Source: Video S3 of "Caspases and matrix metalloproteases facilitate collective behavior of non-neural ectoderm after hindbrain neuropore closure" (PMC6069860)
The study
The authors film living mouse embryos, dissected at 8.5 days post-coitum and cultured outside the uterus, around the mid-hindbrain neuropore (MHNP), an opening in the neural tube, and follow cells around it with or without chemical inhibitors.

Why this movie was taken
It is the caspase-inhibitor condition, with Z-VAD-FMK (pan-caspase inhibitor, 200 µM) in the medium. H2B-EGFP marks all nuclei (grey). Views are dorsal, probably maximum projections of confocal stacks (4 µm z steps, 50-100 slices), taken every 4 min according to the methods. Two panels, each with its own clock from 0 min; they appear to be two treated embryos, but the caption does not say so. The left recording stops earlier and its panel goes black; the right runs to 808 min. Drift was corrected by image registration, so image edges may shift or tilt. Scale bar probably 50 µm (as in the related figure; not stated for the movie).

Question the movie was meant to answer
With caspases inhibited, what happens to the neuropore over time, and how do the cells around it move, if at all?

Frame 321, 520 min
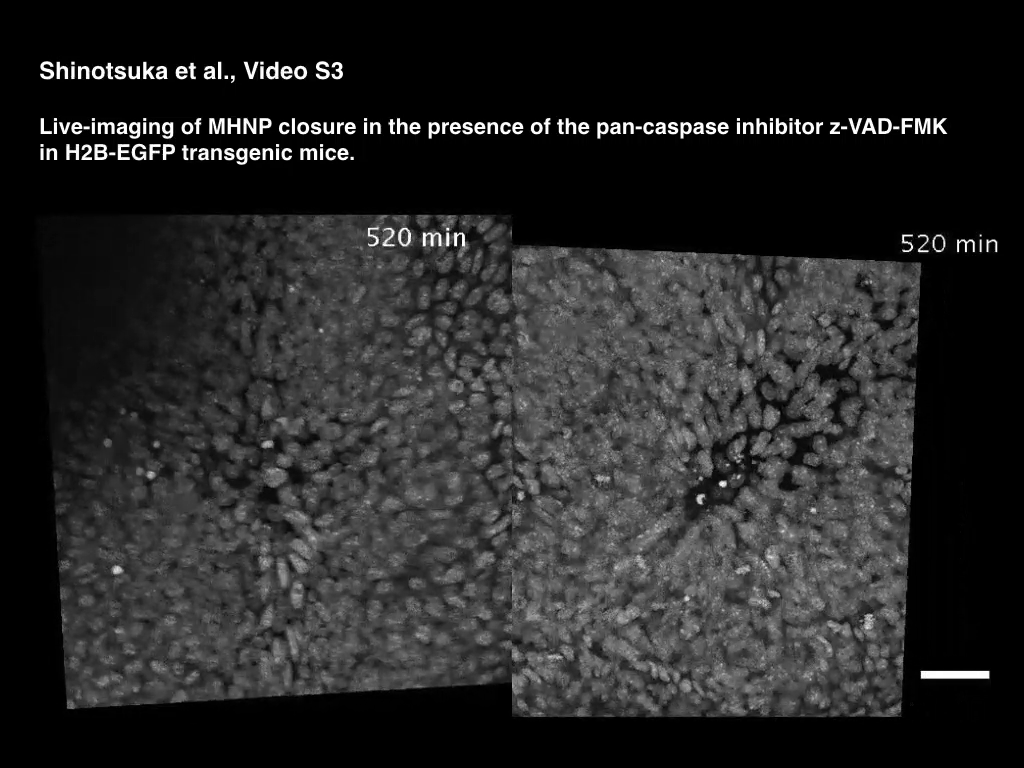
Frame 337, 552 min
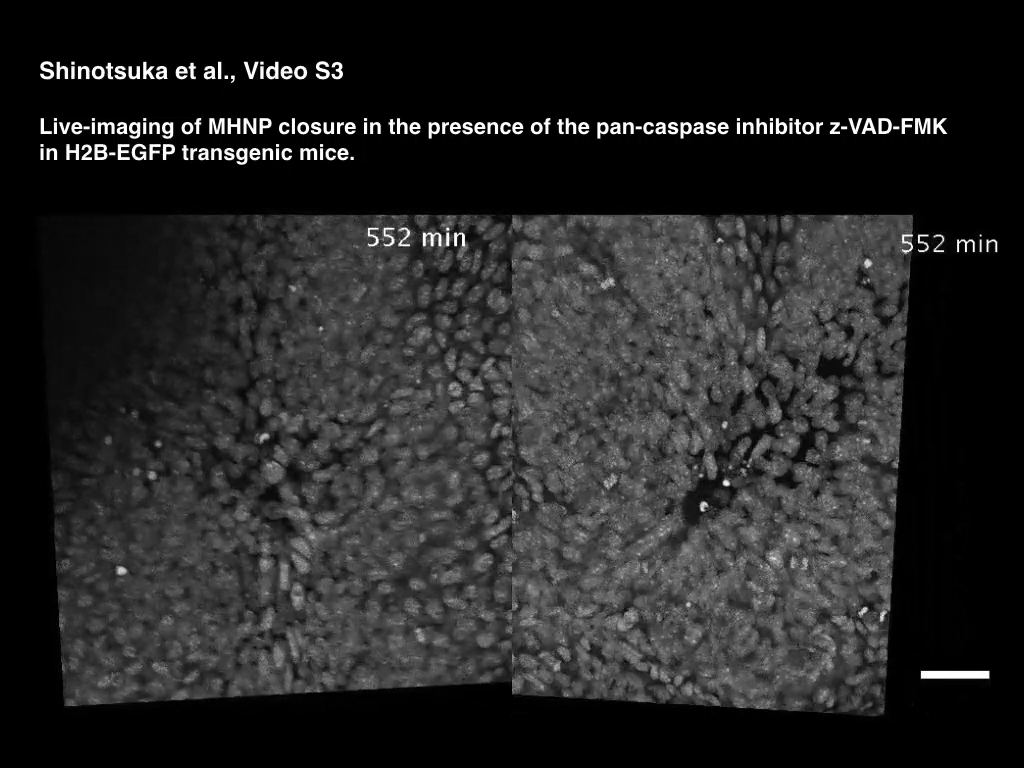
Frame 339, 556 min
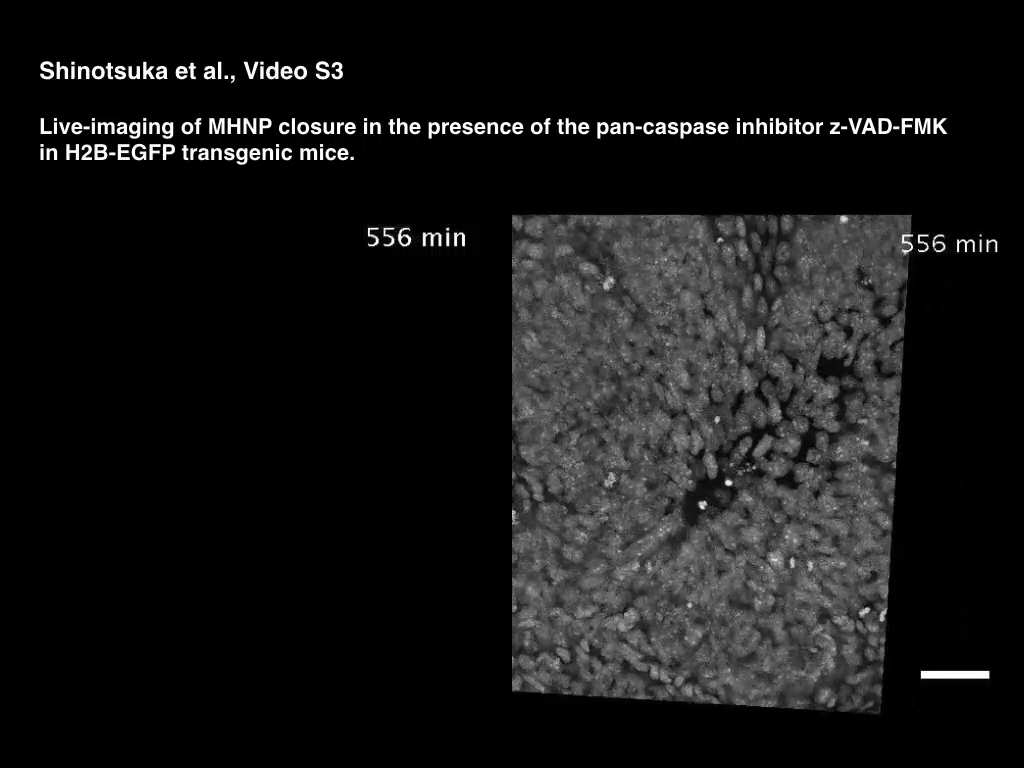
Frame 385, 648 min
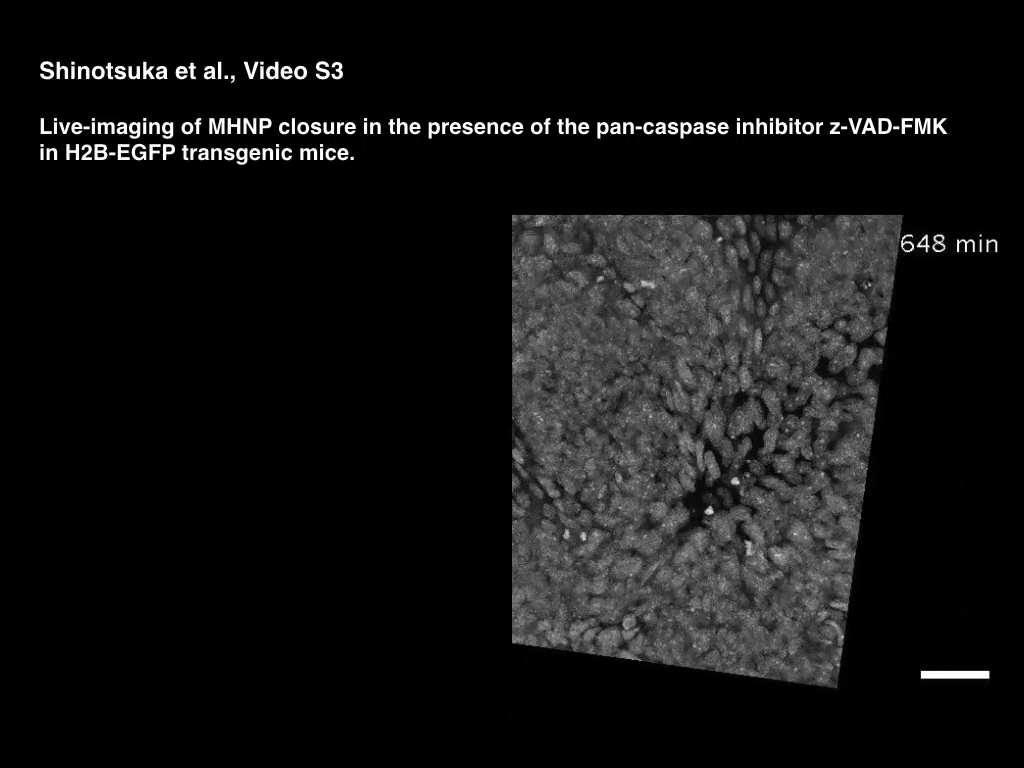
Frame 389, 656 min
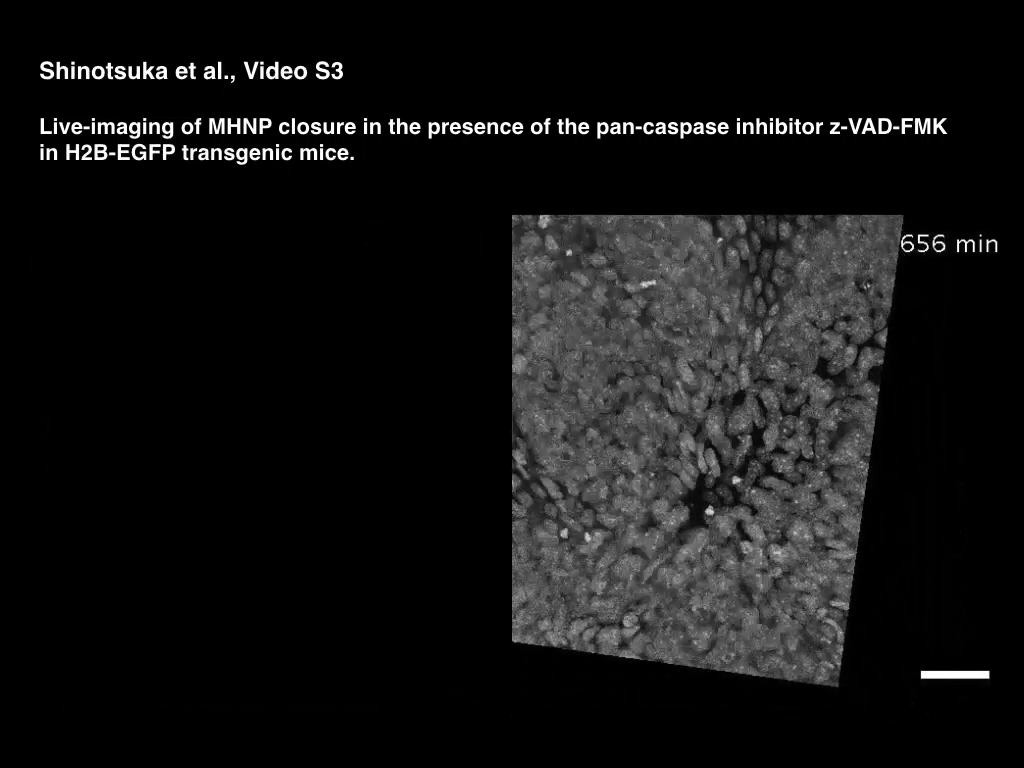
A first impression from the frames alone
The two 'stationary' bodies move apart, suggesting the last-closed spot is slowly stretched. Seen: rough readings from the close-ups put the bodies about 17-18 µm apart at 336-424 min, about 20 µm at 520, 25 at 592, 30 at 656 and 33-34 at 736-808 min (if the bar is 50 µm). The notes say only that they stay put. Separation roughly doubles, and the rise starts near the time the surrounding pocket begins to broaden (about 456 min). Inference: the bodies act as accidental fiducials, so the tissue or covering that holds them may be stretching along the seam for hours, with the late cleft as its end stage. Alternatives are independent drift in fluid, being pushed by neighbouring cells, or a change of tilt in projection.

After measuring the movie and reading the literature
Two dead-looking bodies separate more than their surroundings
In one drug-treated mouse embryo, two bright, dead-looking cell remnants at the spot where the neural opening closed last first drew together and then moved apart, with the tissue beside them accounting for only about a third of the movement, so they are poor markers of any slow stretch.

The first reader saw two compact bright bodies at the last-closed spot of the larger pore move apart and proposed that they mark slow stretching. What follows is one pair in one embryo, seen in projection.

The movement is real. The bodies first draw together, from 19.7 µm at 336 min to 13.8 µm near 464 min, then separate to 25 µm at 592, 30 at 656 and 33.7 at 808 min. Scatter is about 0.9 µm. Nearly all the gain comes before 690 min. Registration rotates the picture without shear, and Fig. 2b, which shows this embryo, gives 34 µm at the end.

The stretching idea gets partial support. Tissue on each body's own side also separates along the joining line: 2.9 µm of the bodies' 6.6 from 464 to 536 min and 2.3 of 3.8 to 592 min. The dark gap around one body grows over the same hours. So the place does open locally. But later the tissue goes the other way in two intervals, and in total it supplies about 6.4 of 17.9 µm. The bodies' earlier approach has no counterpart in the tissue, and after 704 min both slide 9-13 µm while nearby tissue shifts at most 2.5 µm. Tissue deformation over a wider area explains almost none of the rise, though the same method detects pore closure. Its modest stretch runs across, not along, the joining line.

A caution runs against me as well: starting from 336 min, 455 of 1858 tissue pairs diverge as much as the bodies do by 656 min; only from the bodies' minimum is it rare, 7 of 1296. Divergence of this size is therefore not remarkable in this tissue.

The bodies look like dying ridge cells: one is already condensed on the rim by about 164 min, the other condenses near 300-336 min. No marker tests this, and neither the cause of movement nor depth can be tested here. A persistent groove (Fig. 4f) could hide a change of depth.

I read this as a gap that opened locally and carried the bodies part of the way, with each also moving on its own. All four figures were viewed. The source shows the bodies without comment, mentions apoptotic bodies at the fusion line, and its plot for this embryo ends near 450 min. No comparable pair was found in three other movies. Interest is low.

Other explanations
(a) Both bodies are faithful markers of a stretching seam or cover, about 0.15. For: adjacent tissue gives about half of the rise from 464 to 592 min; dark area within 30 px of A grows from 176 to 730 µm2 between 392 and 608 min; wide tissue shows a 1.2-fold stretch from 392 to 536 min. Against: that wide stretch runs nearly at right angles to the joining line, tissue moves the other way in two intervals, and both bodies later slide past tissue.
(b) Change of depth or tilt in projection as main cause, about 0.12. A groove persists under Z-VAD (Fig. 4f). Cannot be tested without stacks.
(c) Release of cells as in controls ('backward movement'), about 0.05. In Fig. 2b, of 6 marked cells that I could match at 216 and 808 min, 2 moved farther from the standard cell (22 to 37, 40 to 49 µm) and 4 came nearer (24 to 17, 40 to 34, 81 to 75, 113 to 101), by my marker readings.
(d) Registration or tracking artefact, about 0.03.

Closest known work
PMC6069860 (source, opened) is the nearest: same embryo, apoptotic bodies at the midline, reduced cell relocation under Z-VAD, persisting groove. Left as new: the measured approach and separation of one pair of bodies after the plotted period, and its mismatch with nearby tissue.
PMC8126771 (opened, selected passages): mouse hindbrain neuropore closure, purse strings, particle image velocimetry, cell tracks and neighbour exchange. Same site; in the passages read it concerns closure, not bodies hours afterwards or caspase inhibition.
PMC3241723 (Yamaguchi 2011; could not be opened): from memory describes dying cells that move about; a lead only.
PMC10618430 (search opening only): surface ectoderm tension in spinal closure; different site.

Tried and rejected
My first reading, that the nearby tissue does not separate at all, was rejected by a check: earlier samples overlapped both bodies or were fitted over a wide area and diluted local opening. The rarity of the divergence among tissue pairs depends on starting at the bodies' minimum and weakens from earlier starts. Registration shear and noise as sole causes: rejected. Comparable pairs in S1, S2 and S4: none usable found. An automatic peak search in the left panel picked up clock text and ordinary nuclei; only bodies confirmed by eye were used. About half of the long chained tracks are lost by the end (195-210 of 427-428 kept).

